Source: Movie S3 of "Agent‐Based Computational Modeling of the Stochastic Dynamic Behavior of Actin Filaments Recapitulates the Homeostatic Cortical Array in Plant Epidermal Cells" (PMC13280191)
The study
The authors build an agent-based computer model of single actin filaments in the cortex of plant epidermal cells and compare it with live-cell imaging of Arabidopsis hypocotyls.

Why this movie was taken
It is one of six short live-imaging examples, each illustrating one aspect of single-filament behaviour in the cortical actin array. It shows part of an epidermal cell from a dark-grown Arabidopsis hypocotyl expressing GFP-fABD2, a fluorescent reporter that labels actin filaments (greyscale, brighter means more label). The array contains both single filaments and bundles, which the authors tell apart partly by fluorescence intensity. No mutation or drug treatment is stated for this movie. Single panel, variable-angle epifluorescence microscopy, one frame per second, clock printed from 1 s to 18 s, played at 5 frames per second. Scale bar 2 µm.

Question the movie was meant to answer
How do individual cortical actin filaments behave over a few seconds, and does the length or position of any of them change?

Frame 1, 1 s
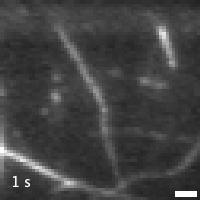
The outer cytoplasm of this hypocotyl epidermal cell holds a sparse actin array just beneath the plasma membrane, where filaments and bundles help organise vesicle delivery and organelle movement during cell expansion. GFP-fABD2 binds along filament sides, so its brightness roughly reports how many filaments lie together, but not their polarity. In other work on these cells, single filaments grow at about 1.7 µm/s on average, mostly live under 30 s, and are cut into pieces by severing proteins such as ADF4 (PMC3426786). They also buckle, straighten, slide, join end to end and zip into bundles, partly through myosin and crosslinkers. One frame per second over 18 s can therefore test whether a given filament grows, shortens, breaks or moves.

At the start, one long, dim filament, probably single, crosses the cortex for roughly 15 µm without an obvious gap. It bends gently midway, so it is not fully straight, and fades toward a junction where a thin, still dimmer curved strand meets a thick strand about twice as bright as the long filament, probably a bundle. A short, bright rod and a dimmer fragment lie to one side; the small spots could be filament pieces or filaments passing out of the illuminated layer. One frame cannot reveal growth, force or which end is the growing one.

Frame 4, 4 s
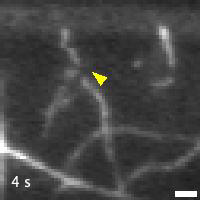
A new filament emerges from the small spots beside the long one, and one of its ends now reaches toward it. At 2 s it is a bright spot with a short tail, so it probably extends an existing fragment rather than starting from nothing. By 3 s it is a curved piece about 3 µm long. By 4 s patchy signal extends to roughly 6 µm, mostly at the end nearest the long filament, while the far end stays nearly in place. The authors' arrowhead seems to follow that leading end. Subunit addition there is plausible, but 3 µm in one second is nearly twice the average rate in these cells (1.7 µm/s, PMC3426786), so end joining or a filament settling into the illuminated layer may contribute.

Between 3 and 4 s the long filament kinks and shows a gap near this end. Bending out of the layer could mimic a break, but the authors' companion movie of this same filament marks it as severing; ADF/cofilin is the likely cutter, though unlabelled. Lower down, a dim crossing strand already showed faintly on one side of the long filament; its other side, about 5 µm long, appears all at once at 2 s, too abruptly to assume growth. The bundle barely shifts.

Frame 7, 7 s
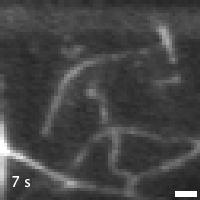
The new filament is elongating very fast from one end: its far end stays nearly fixed while a faint leading part runs past the broken long filament and bends in a smooth arc toward the bright rod. Its total length reaches about 11 µm at 5 s and about 14 µm at 6 s, when faint, patchy signal comes within roughly 1 µm of the rod. The tip thus averages between 3 and 4 µm/s from 3 to 6 s, much as the authors' arrowhead does, and about twice the average growth rate in these cells. Fast subunit addition at the barbed end is still likely to contribute, but joining, or a filament settling into the illuminated layer, could account for part. The leading part stays much dimmer than the older part and fills in behind the tip through 7 s. Sliding of the whole filament fits poorly with the fixed far end.

The long filament meanwhile comes apart. Its upper piece dwindles to a small patch, and its middle piece kinks at 6 s, a break the authors also mark as severing, then ends in a bright spot at 7 s. A second gap opens near the crossing strand, with the lower piece displaced about 1 µm sideways. The thin curved strand at its foot straightens and its junction shifts by about 1 µm over the same second, so tension, myosin or cytoplasmic flow probably moves the pieces once ADF/cofilin, or another severing protein, has cut them.

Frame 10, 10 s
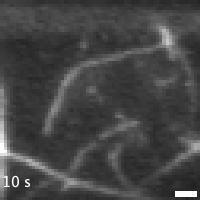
The new filament now spans to the bright rod, about 15 µm from its still-fixed far end. Its faint leading part, already close to the rod at 6–7 s, is continuous with it by 8 s and roughly two to three times brighter at 10 s than at 7 s, as reporter binds newly added actin or the filament settles into the illuminated layer. Contact alone does not show joining. A dim arc of about 5 µm extends beyond the rod only at 10 s, with no partial stage at 8 or 9 s. The tip has had several seconds to grow past the rod before becoming visible, but such an abrupt appearance also fits another filament.

Disassembly continues nearby. The long filament's middle piece is reduced to spots by 8 s, and its lower piece bows, then comes away from the crossing strand by 9 s. That strand also opens between 8 and 9 s, leaving a stub on the thin curved strand and a gap that widens to nearly 4 µm as the other part swings. The authors mark the breaks in the long filament at 8 and 9 s as severing. ADF/cofilin with release of bending or tension is likely for both, although the severing protein is unlabelled and ends could also be leaving the layer. The thick bundle persists, as bundles generally do in these cells.

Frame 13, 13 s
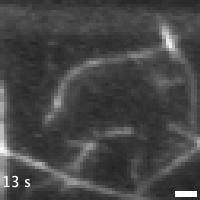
Severing, probably by ADF/cofilin, seems to continue in the crossing strand. It is still nearly continuous at 11 s, but by 12 s it has two misaligned ends. One piece swings flatter and shortens to a rod of about 3–4 µm. The other stays near the bundle, while its broken end shows a hook that is replaced within a second by a faint spur on the other side. Such quick reshaping suggests a slack end moved by thermal motion or cytoplasmic flow, although a second fragment could overlap there. The long filament's lower piece breaks into spots at 11 s, leaving only a short, faint remnant.

The new filament persists but no longer clearly lengthens up to the rod. Its elbow rounds as it bows, and its far end stays within about 1 µm. The arc beyond the rod brightens, and by 13 s runs about 7 µm, almost to the strands by the old stub. Its persistence confirms a real filament. Continued growth past the rod is plausible, but the arc also lines up with the rod, so it may be a separate filament.

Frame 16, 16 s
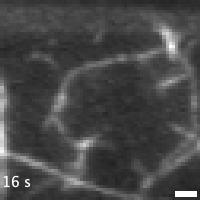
The far end of the new filament gains a connection to the remains of the crossing strand. By 14 s the drifting rod has moved toward the stub on the bundle, and the two look continuous; by 15 s the spur spans about 4 µm to the new filament's nearly fixed far end. The spur's persistence now makes a separate filament more likely than my slack-end explanation.

As the spur lengthens, the rod's free end retreats about 3 µm, so one filament may be sliding through the junction, perhaps pulled by myosin; growth at one end with loss at the other is also possible. At 16 s the link meets the new filament slightly short of its tip, leaving a small tail, and the junction with the rod and stub brightens. That suits overlap or crosslinking better than clean end-to-end annealing.

Assembly also resumes where the long filament was lost: beside the new filament's elbow a small patch appears at 14 s and is a curved filament of about 2–3 µm by 15–16 s, grown there or settling into the layer. Elsewhere, a side fragment brightens and tilts to meet the arc, which persists, while the thin curved strand widens into two lines, perhaps partial unbundling or a neighbouring filament appearing.

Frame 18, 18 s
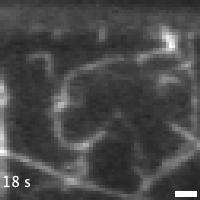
The new filament and the spur are now aligned into one smooth path. The small tail at their contact shrinks at 17 s and is almost gone by 18 s, while a bright patch remains just above it. Overlapping ends zipping together, probably with crosslinkers, would explain this, though late annealing is possible. The path curves on into the old rod as its link to the bundle stub thins, so these three may now behave as one strand.

The rod's free end re-extends by about 1 µm while the spur stays put, which weakens my earlier idea of sliding through the junction; a fainter thread beyond it may be further growth or another filament.

Near the bright rod, the new filament kinks at 17 s, at a point already dim at 16 s, and by 18 s its signal there falls to about a third to a half of that on either side over about 1 µm. The sides stay in line and some signal remains, so this could be early severing, probably by ADF/cofilin, or a stretch dipping out of the layer. The arc also parts from the rod and straightens past it, favouring a separate filament. The side fragment's contact with the arc was brief. The small filament by the elbow, now about 4 µm long, bends almost at a right angle.

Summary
Actin filaments beneath the plasma membrane of this epidermal cell turn over within seconds, while a bundle stays in place. In other work on these cells, fast growth at barbed ends is balanced mainly by severing, so the array is continually rebuilt. Here, a dim filament, probably single, is about 15 µm long at 1 s, kinks and gaps by 4 s, and is reduced to spots and short remnants by 11 s. Meanwhile a new filament emerges, probably from a fragment visible at 2 s; its faint tip reaches about 11 µm by 5 s and nears a bright rod at about 14 µm by 6 s, and its whole length is evenly labelled at about 15 µm by 10 s, its far end nearly fixed. A strand crossing the old filament opens at 8–9 s and separates further by 12 s. From 14 to 18 s a spur links the new filament's far end to that strand's remains, forming one smooth path, and another short filament appears beside its elbow. At 18 s the new filament itself thins to a partial gap near the rod. The bundle persists throughout, as crosslinked bundles usually do.

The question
Yes, both length and position change, and the movie answers this clearly at the level of visible filaments. One filament lengthens from about 3 µm at 3 s to about 14 µm at 6 s, mainly from one end; the near-fixed other end argues against whole-filament sliding. The long filament breaks up between 4 and 11 s, with pieces shifting sideways at 7 s and bowing at 8–9 s; the authors' companion movie of the same filament calls this multiple severing. The mechanisms are only partly answered. The tip's 3–4 µm/s is about twice the average of 1.7 µm/s in these cells (PMC3426786). Rapid polymerisation may drive much of it, but polarity and subunits are unmarked. Joining, and filaments moving in or out of the illuminated layer, could mimic growth or loss.

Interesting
First, the new filament's far end meets the spur at 15–16 s, and their overlap straightens into one path by 18 s. This could be zipping by crosslinkers or late annealing. I am confident of the contact, but unsure of the mechanism. Imaging faster in two colours, and in capping-protein mutants, would help, since capping protein normally limits annealing (PMC8910749).

Second, kinks accompany gaps in the old filament (3–4 s and 6–7 s) and the new one, where a dim point at 16 s kinks at 17 s and thins further at 18 s. Bending may promote severing, or severing may free ends to bend. Confidence is low to moderate, with few events. Curvature before many breaks could be compared between wild type and ADF mutants, with severing proteins labelled.

Third, the new filament's leading part is much fainter than its older part when it arrives at 5–7 s, then evens out by 10–11 s. The reporter may lag behind growth, or the tip may lie deeper. I am confident of the delay, but not of its cause. A second actin reporter plus depth-resolved imaging could separate these.

